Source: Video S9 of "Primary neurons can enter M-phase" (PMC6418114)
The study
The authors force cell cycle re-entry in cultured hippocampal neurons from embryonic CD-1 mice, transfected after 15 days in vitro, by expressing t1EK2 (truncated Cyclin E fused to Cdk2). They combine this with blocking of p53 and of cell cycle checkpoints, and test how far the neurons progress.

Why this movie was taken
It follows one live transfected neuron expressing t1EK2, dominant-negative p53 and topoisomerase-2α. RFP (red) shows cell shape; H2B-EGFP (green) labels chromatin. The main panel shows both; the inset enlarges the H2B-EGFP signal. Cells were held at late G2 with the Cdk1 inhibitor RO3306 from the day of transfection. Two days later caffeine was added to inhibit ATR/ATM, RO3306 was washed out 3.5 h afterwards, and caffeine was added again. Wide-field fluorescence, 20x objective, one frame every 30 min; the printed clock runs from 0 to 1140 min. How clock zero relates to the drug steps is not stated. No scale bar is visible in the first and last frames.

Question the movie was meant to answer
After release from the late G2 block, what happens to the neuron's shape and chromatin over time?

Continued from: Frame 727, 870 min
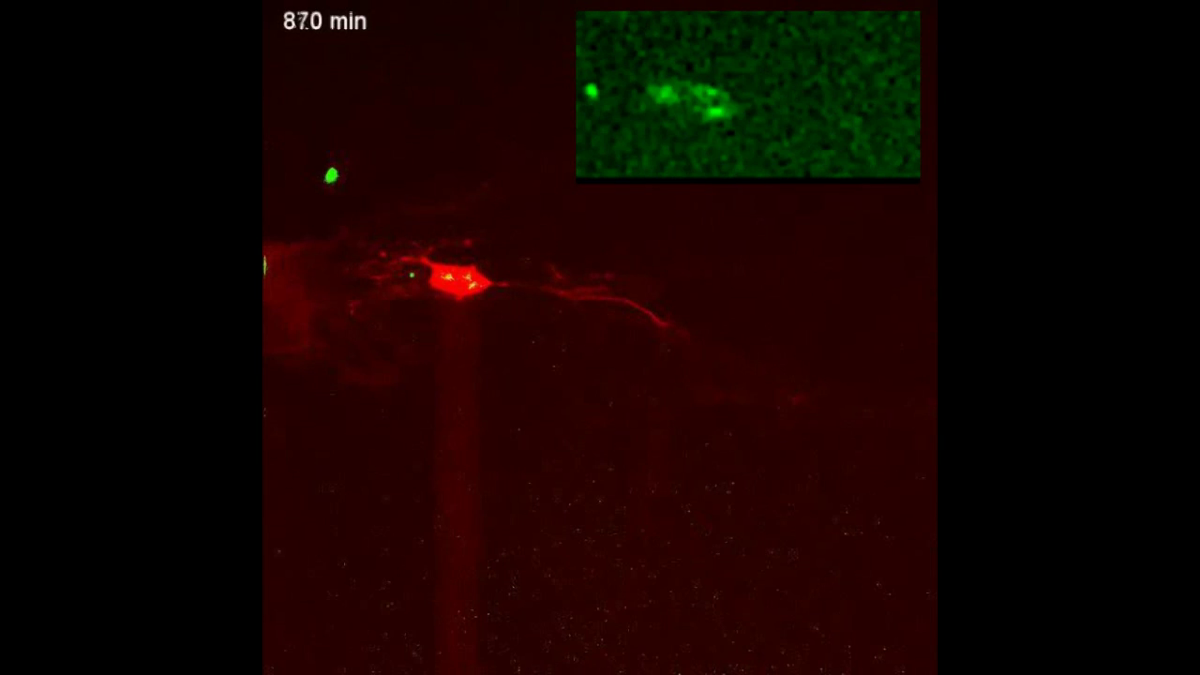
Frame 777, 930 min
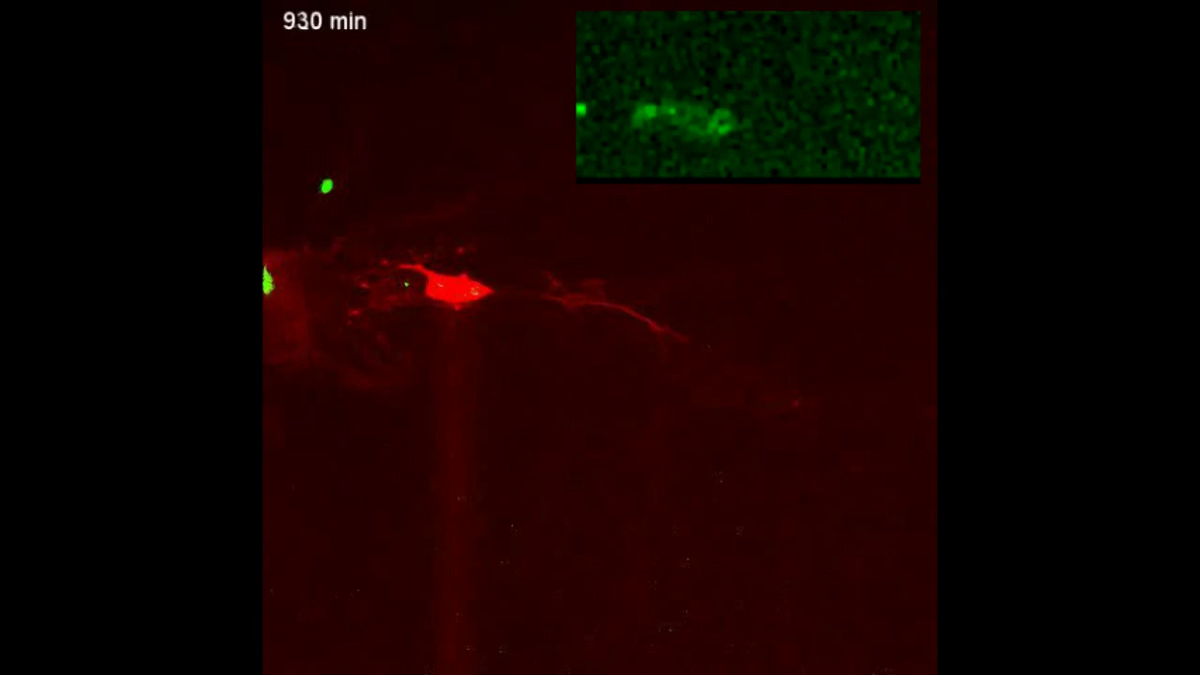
The neuron's chromatin continues to spread along the soma, as in a slow, disorderly anaphase. At 870 min its two main H2B-EGFP concentrations lay about one pre-mitotic nuclear width apart; by 930 min the outermost ones are about one and a half widths apart, most of the gain coming after 900 min. Dimmer chromatin links them in a curved band, and the mass nearer the long process looks ring-like with a dark centre. Total H2B-EGFP is nearly unchanged, so the dimming reflects the same chromatin spread over a longer band, not loss of histone. A spindle pulling or elongating along the soma would spread it this way, with linked or unattached chromosomes left between. Loosening of the chromatin as Cdk1 activity falls is also possible, as is scattering without true anaphase.

The soma changes from angular to a tapered spindle, which could reflect an elongating spindle inside it, but its outline narrows smoothly and shows no cleavage furrow. The stub joining the soma to the long process nearly disappears, while the process farther out persists, so it has thinned locally or possibly detached rather than been reeled in.

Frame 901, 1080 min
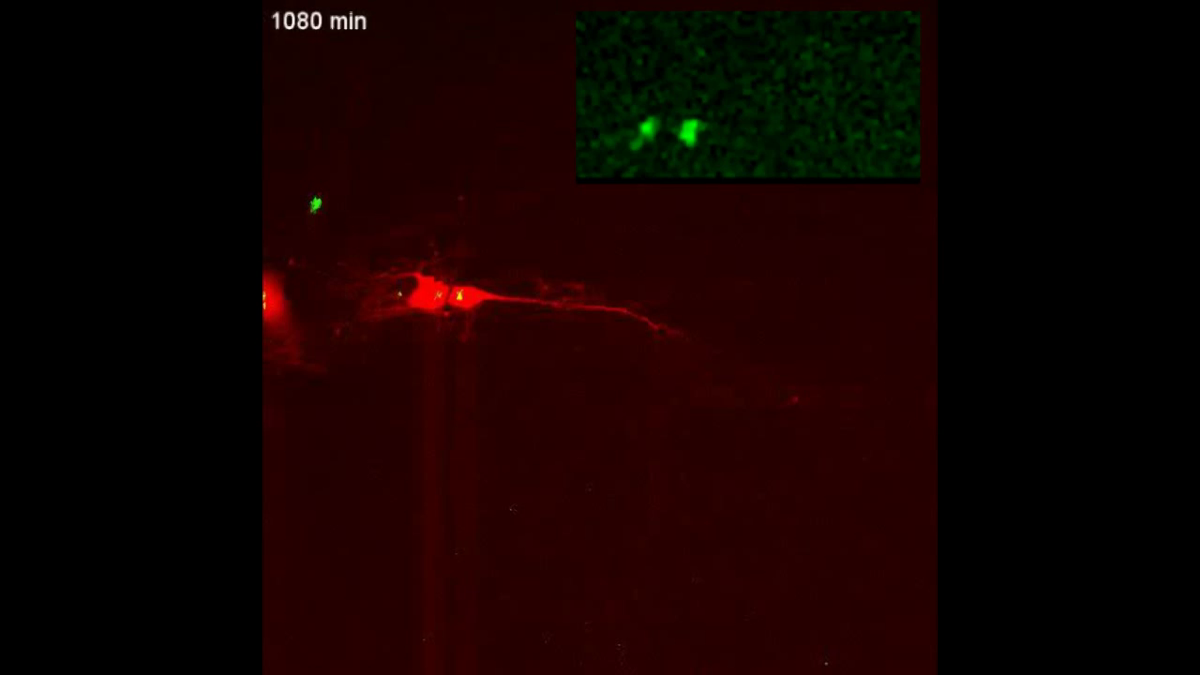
The neuron has divided its soma. Within 30 min of the tapered spindle seen at 930 min, a clear cleft separates two RFP-filled bodies, each with an H2B-EGFP mass. The chromatin band was therefore probably a disorderly anaphase, and enough midzone signalling probably formed to direct actomyosin constriction between the masses. The cleft then almost fills: from 990 to 1050 min the bodies press together and RFP is nearly continuous between them, before a thin dark line reappears at 1080 min. The daughters may only be re-spreading against each other, but partial furrow regression or a remaining bridge would look the same, and wide-field imaging cannot show whether abscission is complete.

The masses do not keep moving apart. They draw back to less than one pre-mitotic nuclear width, become bright and compact, and sit close to the cleft. The one in the body bearing the branching process has a tail pointing away from its partner, which shortens by 1080 min; a chromatin bridge would point toward the partner. The division looks somewhat uneven, with about 55 to 60% of the H2B-EGFP in the cell bearing the long process. Two hours on, neither mass has become a broad interphase-like nucleus; slow mitotic exit or early death could explain this.

That cell's long process refills with RFP at its base, so it had thinned rather than detached. Division therefore proceeded without dismantling the proximal arbor, although the distal half of the long process has not returned to view.

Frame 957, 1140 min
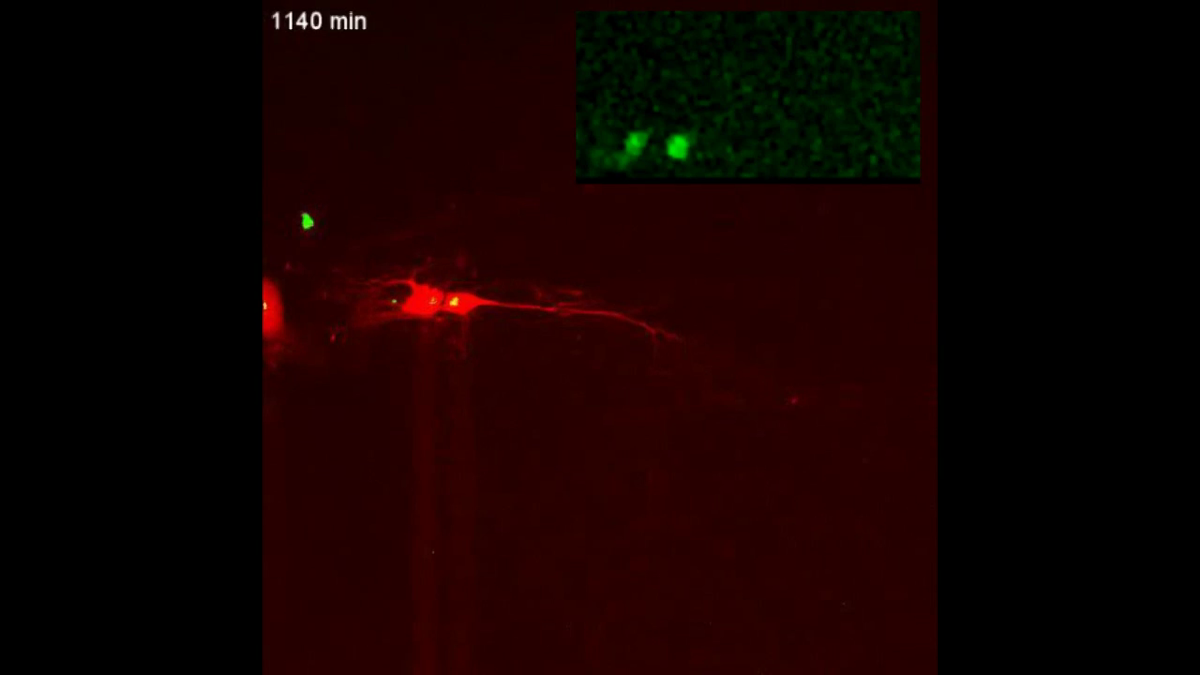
The two daughter cells persist side by side, and their chromatin remains compact. Three hours after the split appeared, a thin dark line still separates the RFP-filled bodies, so the division has not visibly reversed, although a fine cytoplasmic bridge could remain unresolved. The H2B-EGFP mass in the cell bearing the long process keeps about the same size; its outline looks a little smoother, which an envelope reforming around the chromosomes could produce, but it has not begun to swell. Its partner's mass looks dimmer and looser, and its short tail becomes a faint haze on the side away from the cleft. Early decondensation is possible, but so is loss of focus. Lagging chromatin would be expected between the two masses, where none is seen.

The masses stay about one pre-mitotic nuclear width apart. Neither approaches the size of the nucleus before mitosis or breaks into compact beads, so return to interphase is incomplete and apoptosis is not evident. Both daughters keep their inherited proximal processes, suggesting that much of the neuronal cytoskeleton survived. The neuron thus reached chromatin separation and apparent cytokinesis, but the movie does not establish equal genomes, completed abscission or lasting viability.

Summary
In this neuron, t1EK2 supplies cyclin E-Cdk2 activity to drive cell cycle re-entry, dominant-negative p53 weakens arrest and death, and caffeine inhibits ATR/ATM. RO3306 washout should then free Cdk1 to start mitosis. From 0 to about 720 min, the neuron kept one broad H2B-EGFP-labelled nucleus while its soma changed shape only slightly; the nucleus moved slowly toward the branching process, and the distal half of the long process faded from about 480 min. Entry was then quick. By 750 min the chromatin had condensed into a smaller, ragged mass, and by 780 min the soma was a compact oval. From 810 to 930 min the chromatin stretched along the soma in uneven, linked groups, with no clear metaphase plate in the frames. By 960 min a cleft separated two RFP-filled bodies, each with chromatin, probably through a disorderly anaphase and actomyosin constriction. The cleft nearly filled from 990 to 1050 min, then persisted as a thin line to 1140 min. One body bore the branching process, the other the long process. Their chromatin stayed compact, close to the cleft, with about 55 to 60% of the signal in the cell bearing the long process.

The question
The movie answers this partly. It shows clearly that the neuron's soma rounds, its chromatin condenses and separates into two masses, and the cell body splits while the proximal processes remain. The key frames are 720 to 780 min for entry and rounding, 810 to 930 min for chromatin spreading, and 960 to 1140 min for two bodies. Because clock zero is not tied to the washout, the delay after release cannot be given. Wide-field imaging at 30 min intervals cannot establish a normal spindle, equal genomes or completed abscission, and would miss a brief metaphase. One cell without a control also cannot show which treatment was needed, how often this happens, or whether the daughters survive.

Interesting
1. The neuron divides while keeping its proximal arbor. The long process thins at its base (780 to 930 min), then refills. Its distal half fades before mitosis and does not return, although a small RFP-bright body near its end is sharp again late, so focus alone is an unlikely cause. Stable microtubules may survive in processes while somatic ones are rebuilt; the mechanism is a guess. Image labelled tubulin and EB3, with axon and dendrite markers to test whether daughters inherit different compartments.

2. Chromatin spreads for about two hours, to about one and a half nuclear widths between its outermost concentrations at 930 min, and then draws back to less than one as the cleft forms. One daughter mass has a tail pointing away from its partner, not toward it as a chromatin bridge would. In the study's Video S8, by contrast, the masses move farther apart. Under-replicated or tangled DNA, or a weak spindle that collapses, could cause this. I am fairly confident of the disorder and the recoil, not their cause. Use faster confocal imaging with kinetochore and spindle markers, stain for ultrafine bridges, and sequence the daughters.

3. The chromatin separates along the soma's long axis, toward the two main processes. Retained processes might orient the spindle, as retraction fibres do in other cells (PMC4910015), or the elongated shape alone might. The alignment is clear here, but one division could be chance. Measure many divisions and sever a process by laser beforehand.

